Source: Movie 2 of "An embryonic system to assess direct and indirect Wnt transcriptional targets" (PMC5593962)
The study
The authors use Drosophila embryos from mothers mutant for bicoid, nanos and torsolike, which removes the maternal anterior, posterior and terminal patterning signals. In these embryos they switch parts of the Wnt pathway on or off and measure gene expression.

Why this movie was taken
It is part of the basic description of the triple-mutant embryos, before any Wnt manipulation. One whole embryo is filmed live with a light-sheet microscope. Green is Ubi-NLS-GFP, a nuclear marker; red is UAS-myr-Tomato, a membrane marker. The methods list a matching cross: bicoid, nanos, torsolike females carrying the da-Gal4 driver, crossed to Ubi-NLS-GFP; UAS-myr-Tomato. The movie legend itself names only the markers, so the genotype is inferred from this cross and the text. Single panel, both colours overlaid, 400 frames. Frame interval, embryo age at the start, scale and embryo orientation are not given.

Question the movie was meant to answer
How does an embryo lacking these three maternal patterning inputs develop over time, as seen by its nuclei and membranes?

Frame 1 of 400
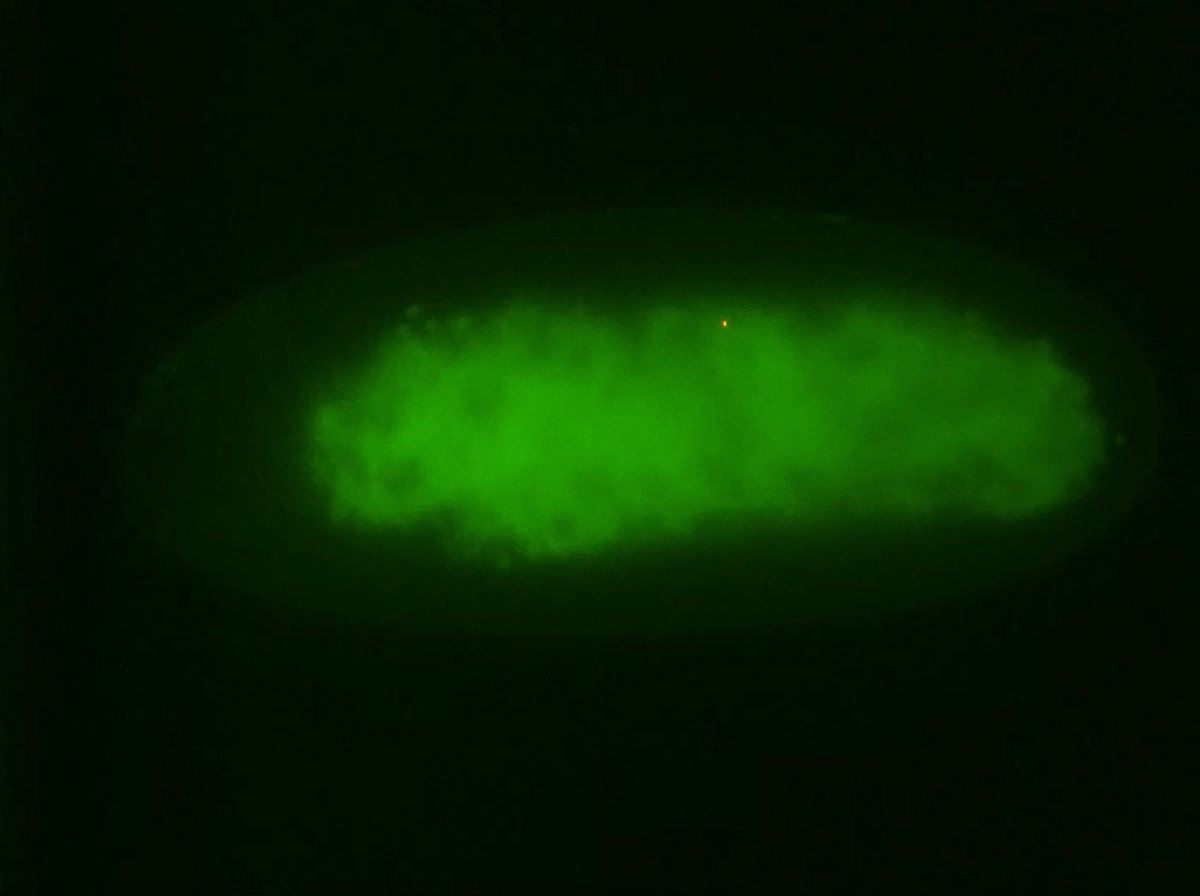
This Drosophila embryo is a yolk-filled egg in which nuclei normally multiply in a shared cytoplasm, move to the cortex and are enclosed by membrane to form a single epithelium around the yolk. In wild type, maternal Bicoid patterns the head and thorax, Nanos permits abdomen formation, and Torsolike activates Torso signalling at both poles. The mother of this embryo supplied none of these, but dorsoventral patterning should be intact. The movie therefore probes which movements survive without anterior-posterior and terminal instructions. In wild type those instructions direct germband extension and the gut invaginations at the poles.

The embryo is now early, probably around the blastoderm stage. A mottled yolk mass glows in the centre, most likely by autofluorescence because it resolves no nuclei, and a dim, yolk-poor layer surrounds it, wider at one pole. That layer shows neither distinct NLS-GFP nuclei nor myr-Tomato outlines. If the inferred cross is right, both reporters come from the father and need zygotic transcription, with Tomato also needing Gal4, so their absence fits an embryo that has made little reporter protein. It does not mean nuclei or cells are missing, and whether the cortex has cellularised cannot be told from this frame.

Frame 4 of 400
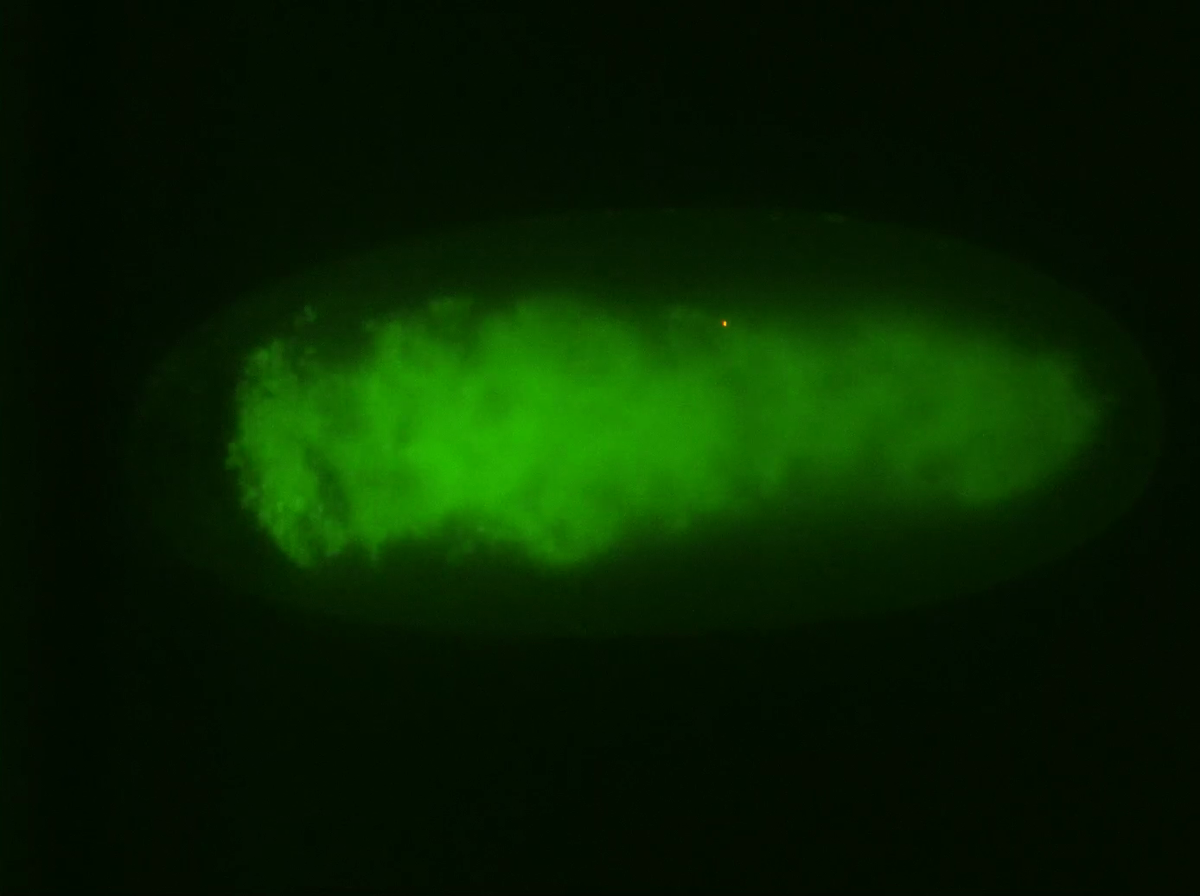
The yolk is flowing along the egg's long axis toward the pole that had the widest yolk-poor zone. Its leading end advances by a similar step in each frame, broadens and loosens into separate granules. Toward the opposite pole the yolk tapers, leaving a thicker yolk-poor layer along its flanks. The egg outline stays put, so the contents are being redistributed inside an egg that has not drifted.

Yolk is viscous and nearly incompressible, so it probably moves passively, pushed by the surrounding cortex or cytoplasm. In wild-type syncytial embryos, cortical actomyosin contractions tied to the nuclear cycles drive such streaming, which would fit here. Thickening or folding of an already cellularised layer could also squeeze yolk toward one end, and a tilt in the imaged plane could exaggerate the taper. The wide polar zone was therefore not a fixed structure. Neither reporter yet resolves nuclei or membranes, so the stage remains open.

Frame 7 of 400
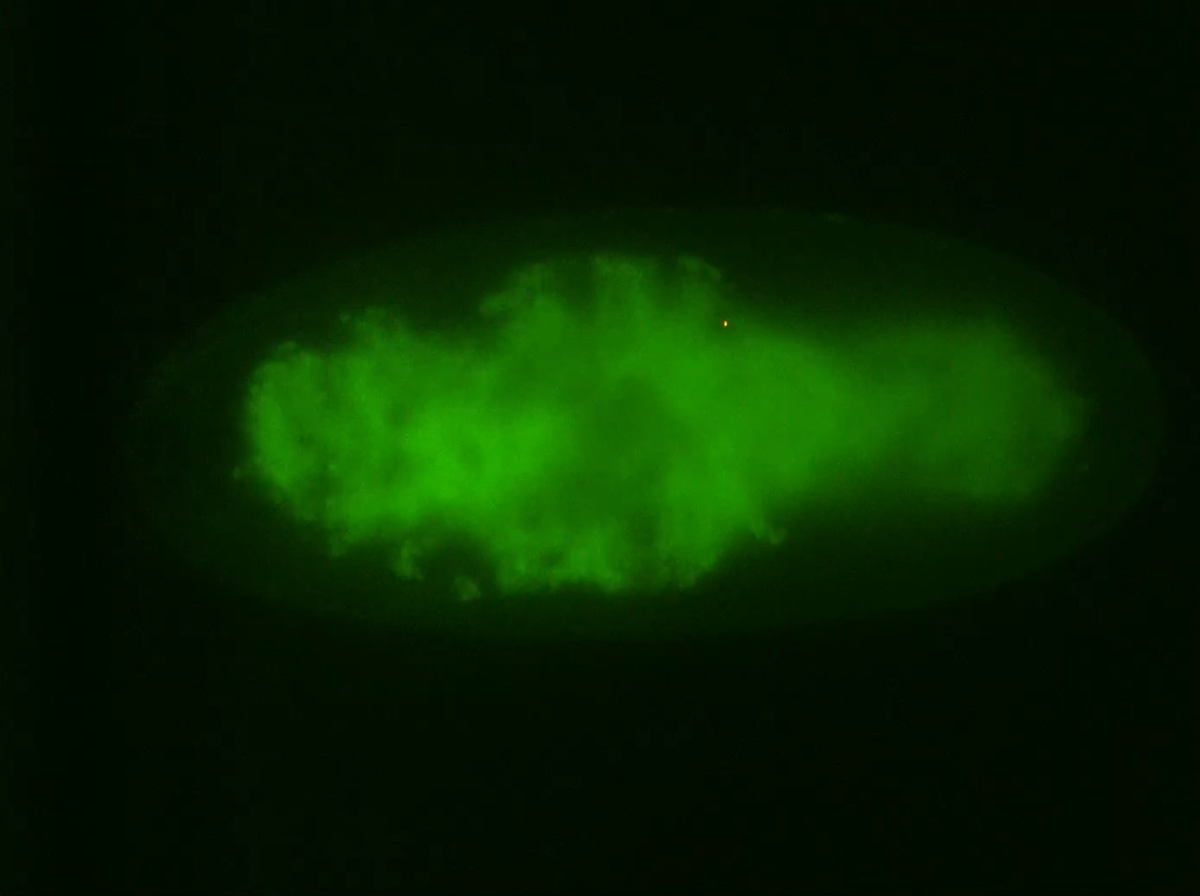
The embryo has reversed its internal flow. The yolk crept a little closer to both poles, then drew back from both, while at mid-egg it spread outward almost equally on the two sides. A waist now separates this bulge from the yolk of the tapered half. With the egg outline unchanged, retreat from the poles and outward spread at mid-egg probably belong to one circulation of incompressible contents. The dimmer core within the bulge suggests that yolk-poor cytoplasm has moved inward as yolk was displaced outward.

A flow that reverses fits cyclic actomyosin contraction of a syncytial cortex better than a one-way fold. The yolk also ends in ragged, granular fringes, leaving a rim only about a tenth of the egg's width, whereas a wild-type cellularised layer is deeper with a smooth basal edge. I therefore lean toward a pre-cellular embryo, though one reversal does not prove a rhythm and neither reporter resolves nuclei or membranes.

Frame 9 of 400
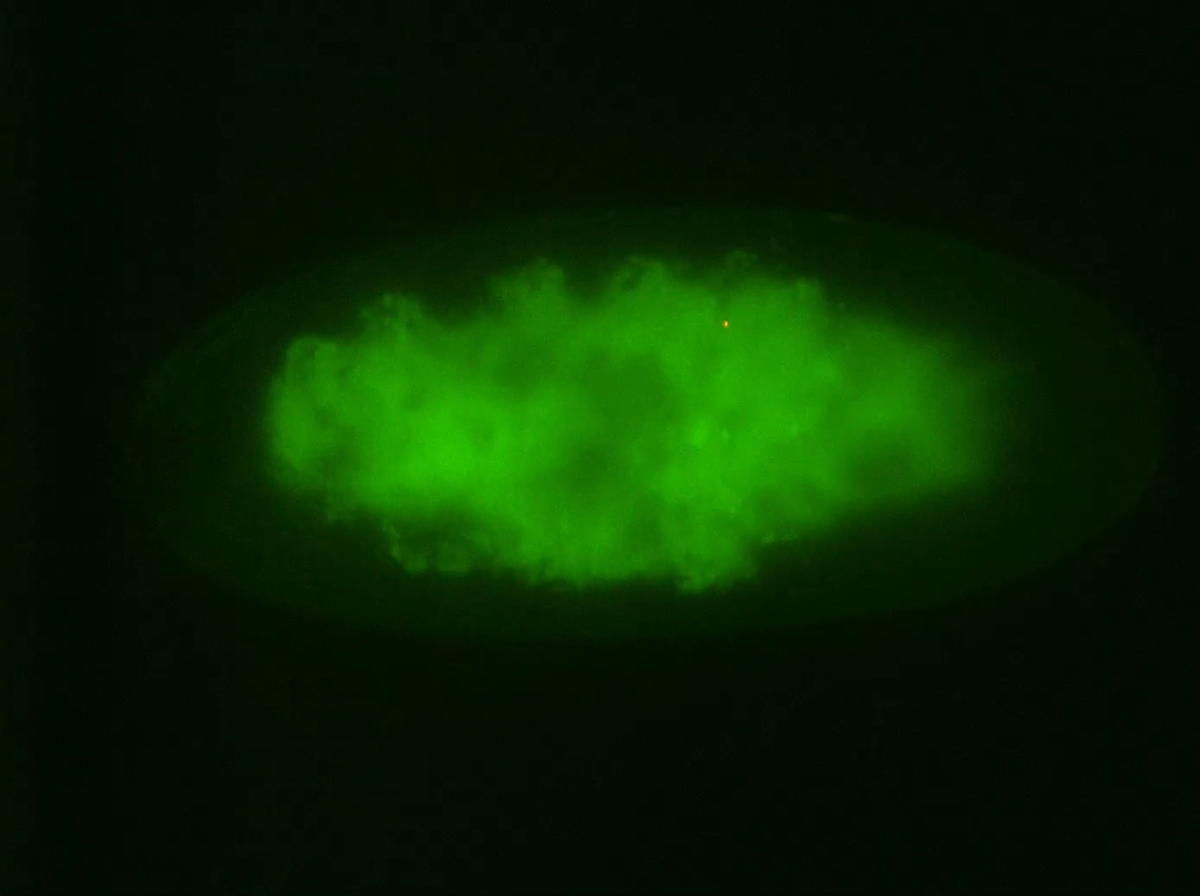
The embryo is still drawing yolk away from both poles, now mostly from the pole of the tapered half. There the leading edge falls back by several percent of egg length, quickly at first and then more slowly, leaving a broad yolk-poor cap. Meanwhile the mid-egg bulge extends toward that pole and erases the waist, and ragged yolk lobes along one flank shift the same way. Because the flank advances while the tip retreats, the contents are probably circulating, not sliding as one block.

Since the waist filled within two frames, it was probably a passing flow shape rather than a fixed tissue fold. The dim core persists but has become patchy, consistent with cytoplasm mixing among the yolk. This further favours a pre-cellular embryo with cortical contraction driving the flow, although slowing alone does not show that the contraction is relaxing, and yolk moving through the imaged plane could contribute. Neither reporter yet resolves nuclei or membranes.

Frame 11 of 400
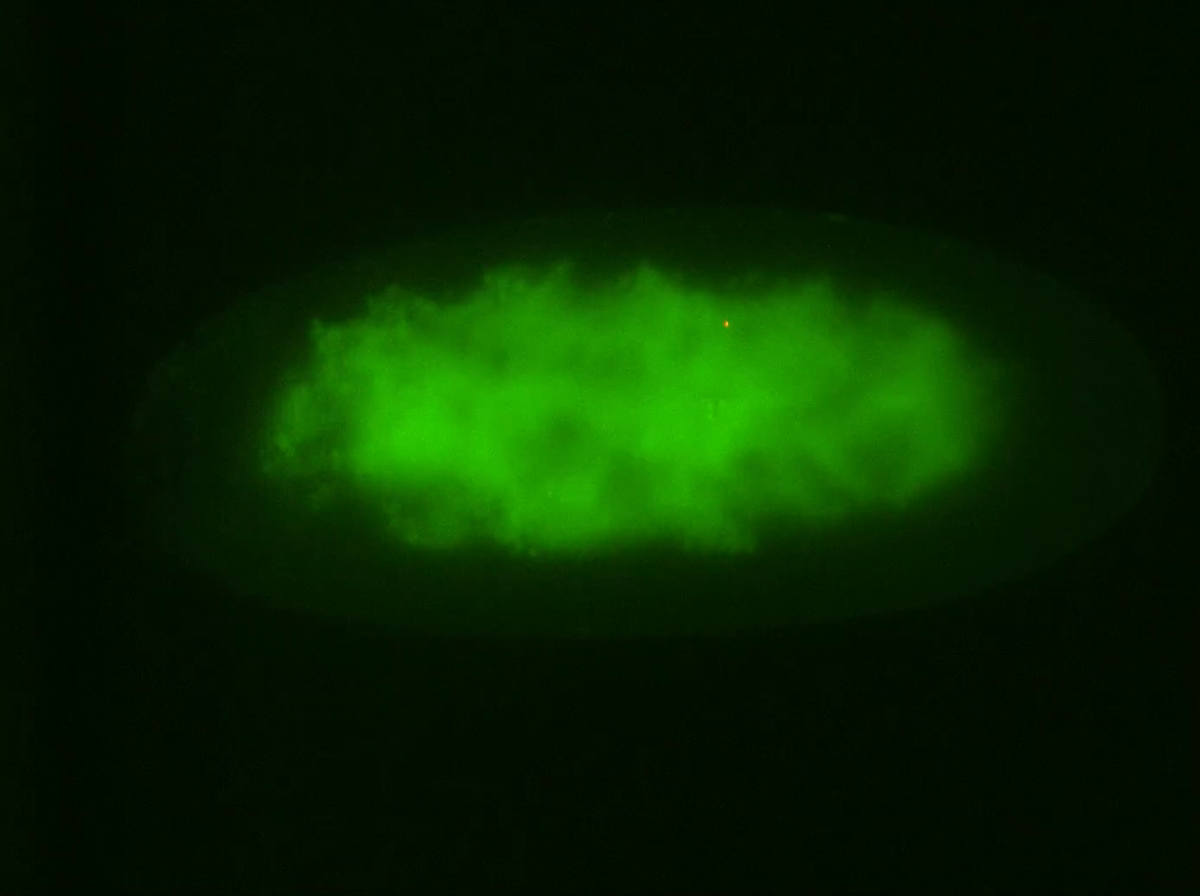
The embryo has reversed its sideways flow: the mid-egg yolk that had spread outward is drawing back in. It withdraws in steady steps, mainly from one flank, where the yolk-poor rim deepens from about a tenth to nearly a fifth of the egg's width; the opposite flank retreats only slightly. Retreat from the poles has almost stopped, and the yolk at one end has become broader and blunter. The dim core shrinks as yolk fills it, so cytoplasm that moved inward earlier is probably being exchanged back toward the cortex.

Movement out and back at mid-egg strengthens the case for a contracting and relaxing syncytial cortex, although the asymmetry could partly reflect yolk leaving the imaged plane. Because rim depth changes within two frames, my earlier use of a thin rim to judge stage was weak. The still ragged yolk edge shows no smooth basal boundary of a finished epithelium, and neither reporter resolves nuclei or membranes.

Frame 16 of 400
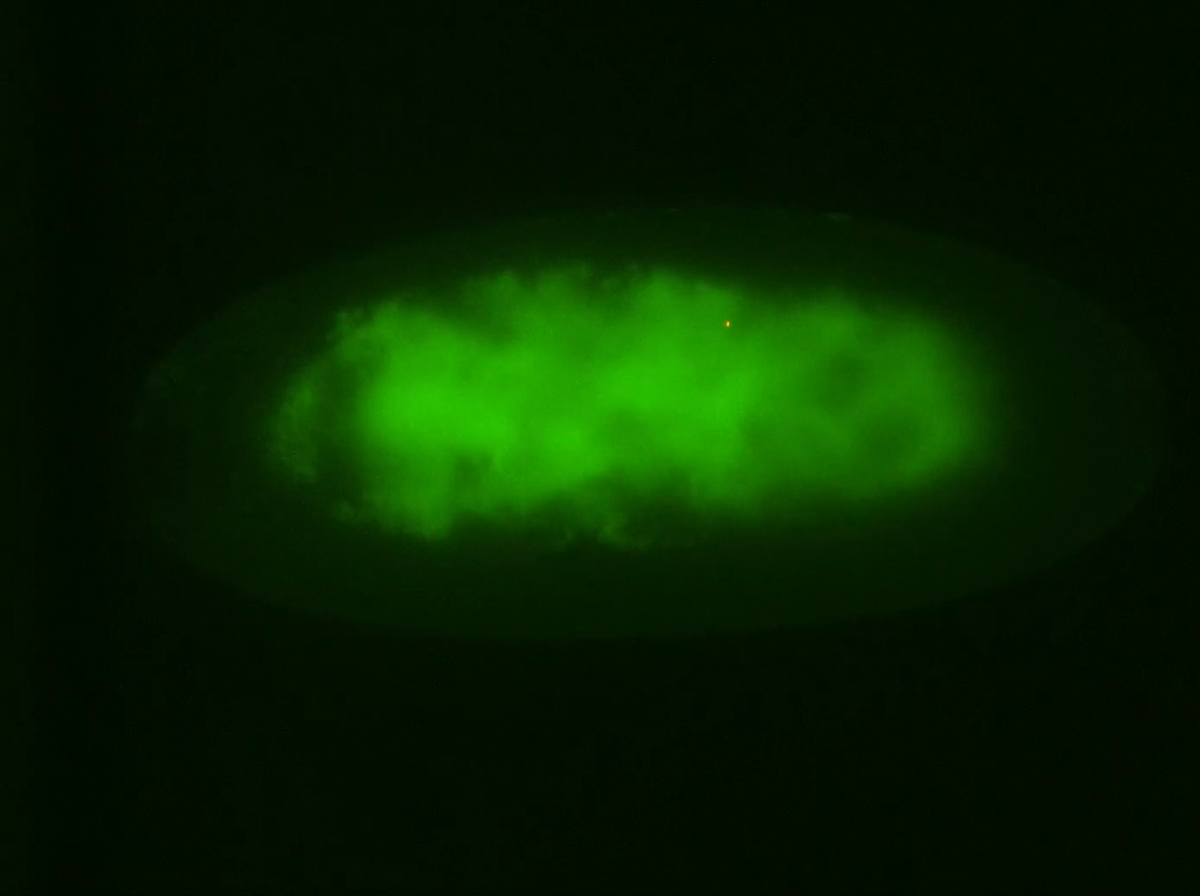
The embryo's large-scale streaming has calmed. Yolk at both ends holds nearly the same position, drawing back only slightly, while the flank that was retreating pulls in a little further, mainly in the half away from the ragged pole. The contents are still being rearranged locally: yolk-poor patches become clearer near the blunt end, and a dim crescent deepens behind the ragged tip, so cytoplasm is probably collecting into pockets between yolk masses rather than mixing evenly.

A small tuft of yolk appears in the rim of the retreating flank, reaches outward, then partly draws back. Yolk entering that rim suggests that no continuous basal membrane seals it off, which favours a pre-cellular embryo, although the tuft may have drifted in from outside the imaged plane. The lull fits a pause between cortical contractions, but one pause cannot establish nuclear cycling. The dim patches are not resolved nuclei, and neither reporter yet marks nuclei or membranes.

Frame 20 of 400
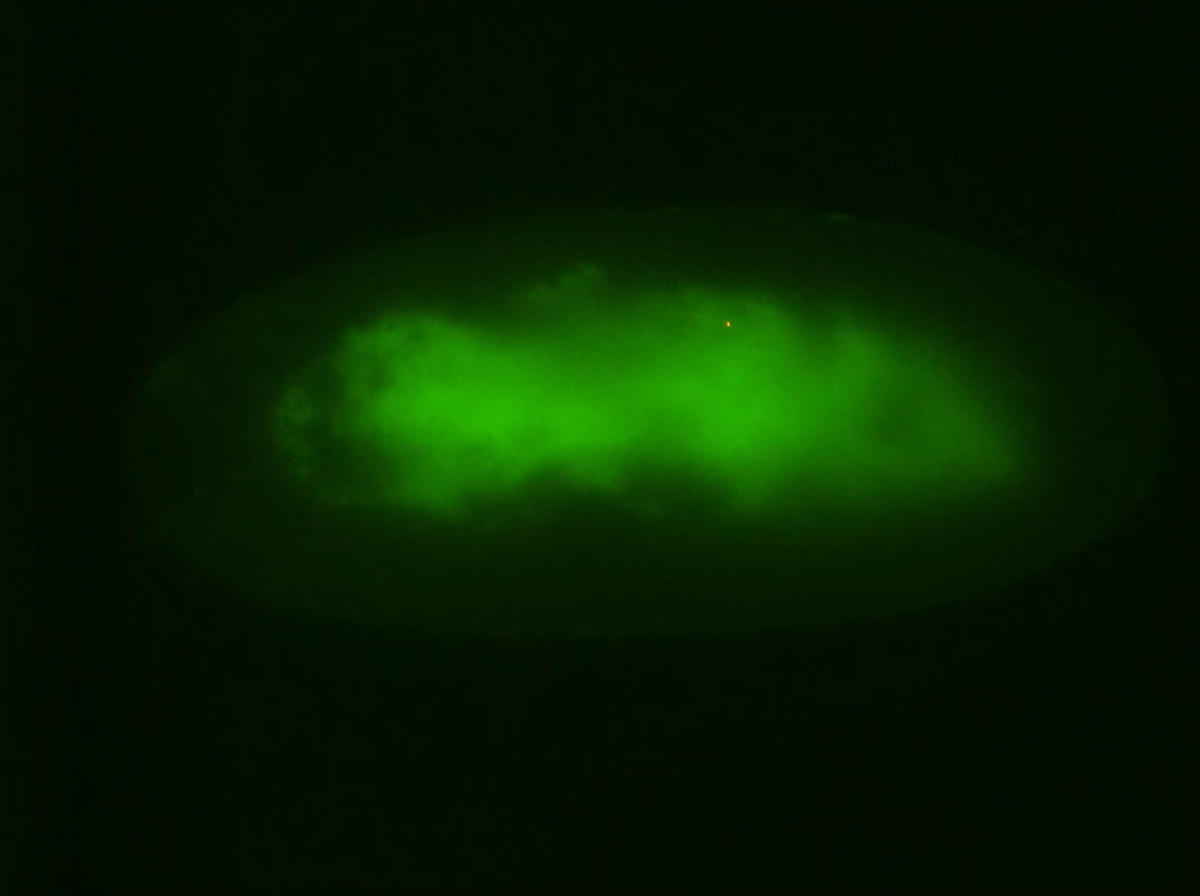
The embryo's lull has ended and its yolk is moving again, in a pattern roughly opposite to the earlier mid-egg bulge. Yolk at mid-egg draws in from both flanks over successive frames, forming a waist, while the blunt end pushes toward its pole by about 3% of egg length and becomes a lopsided taper. The ragged end hardly moves, so the flow is one-sided. The cytoplasmic pockets near the blunt end smear out, showing that they were transient.

A renewed cortical contraction, or cytoplasm flowing inward at mid-egg, could drive yolk along the axis. The visible yolk area shrinks, however, so some yolk has probably also left the imaged plane. On one flank a granular tuft stays near the cortex as the main yolk retreats, suggesting that outer cytoplasm moves differently from the core. This second change of direction supports recurrent flow in a pre-cellular embryo, but nuclear cycles remain unseen because neither reporter resolves nuclei or membranes.

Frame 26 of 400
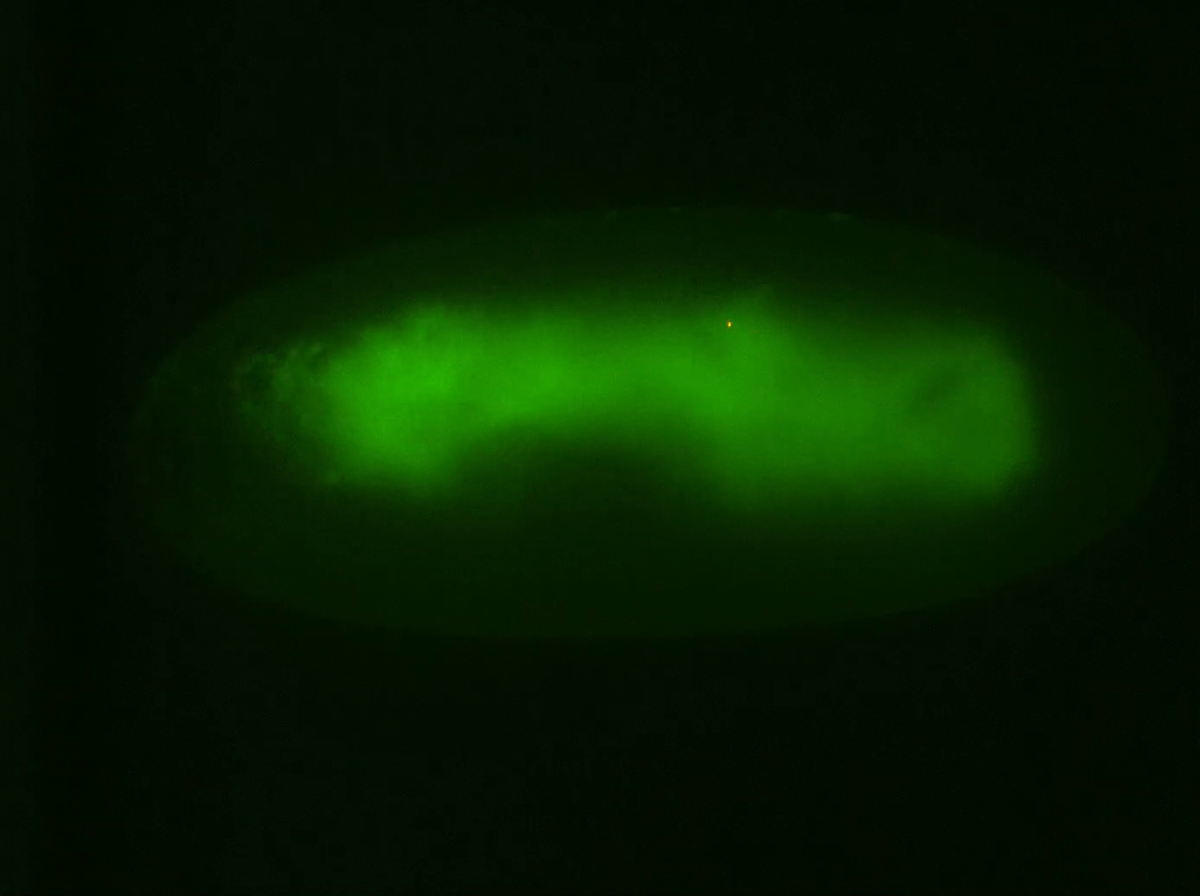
The embryo's mid-egg constriction has become strongly one-sided, and the yolk is now extending toward both poles. On one flank the yolk draws in to form a deep arch filled with yolk-poor material, while the opposite edge straightens and its tuft fades, either merging or leaving the imaged plane. The tapered end first pushes a little further toward its pole, broadens, then slips back slightly. As it stops, granules at the ragged end advance by about 4% of egg length, so the one-sided flow I described was an early phase, with the second end following late.

Inward flow of cytoplasm from one flank probably displaces yolk along the axis, consistent with uneven or travelling cortical contraction. A localised tissue fold is an alternative, but no cell layer is resolved. A slit-like dim pocket near the blunt end, probably trapped cytoplasm, persists for several frames. The smoother flank edges may partly reflect yolk out of focus, so they do not establish cellularisation. Neither reporter resolves nuclei or membranes.

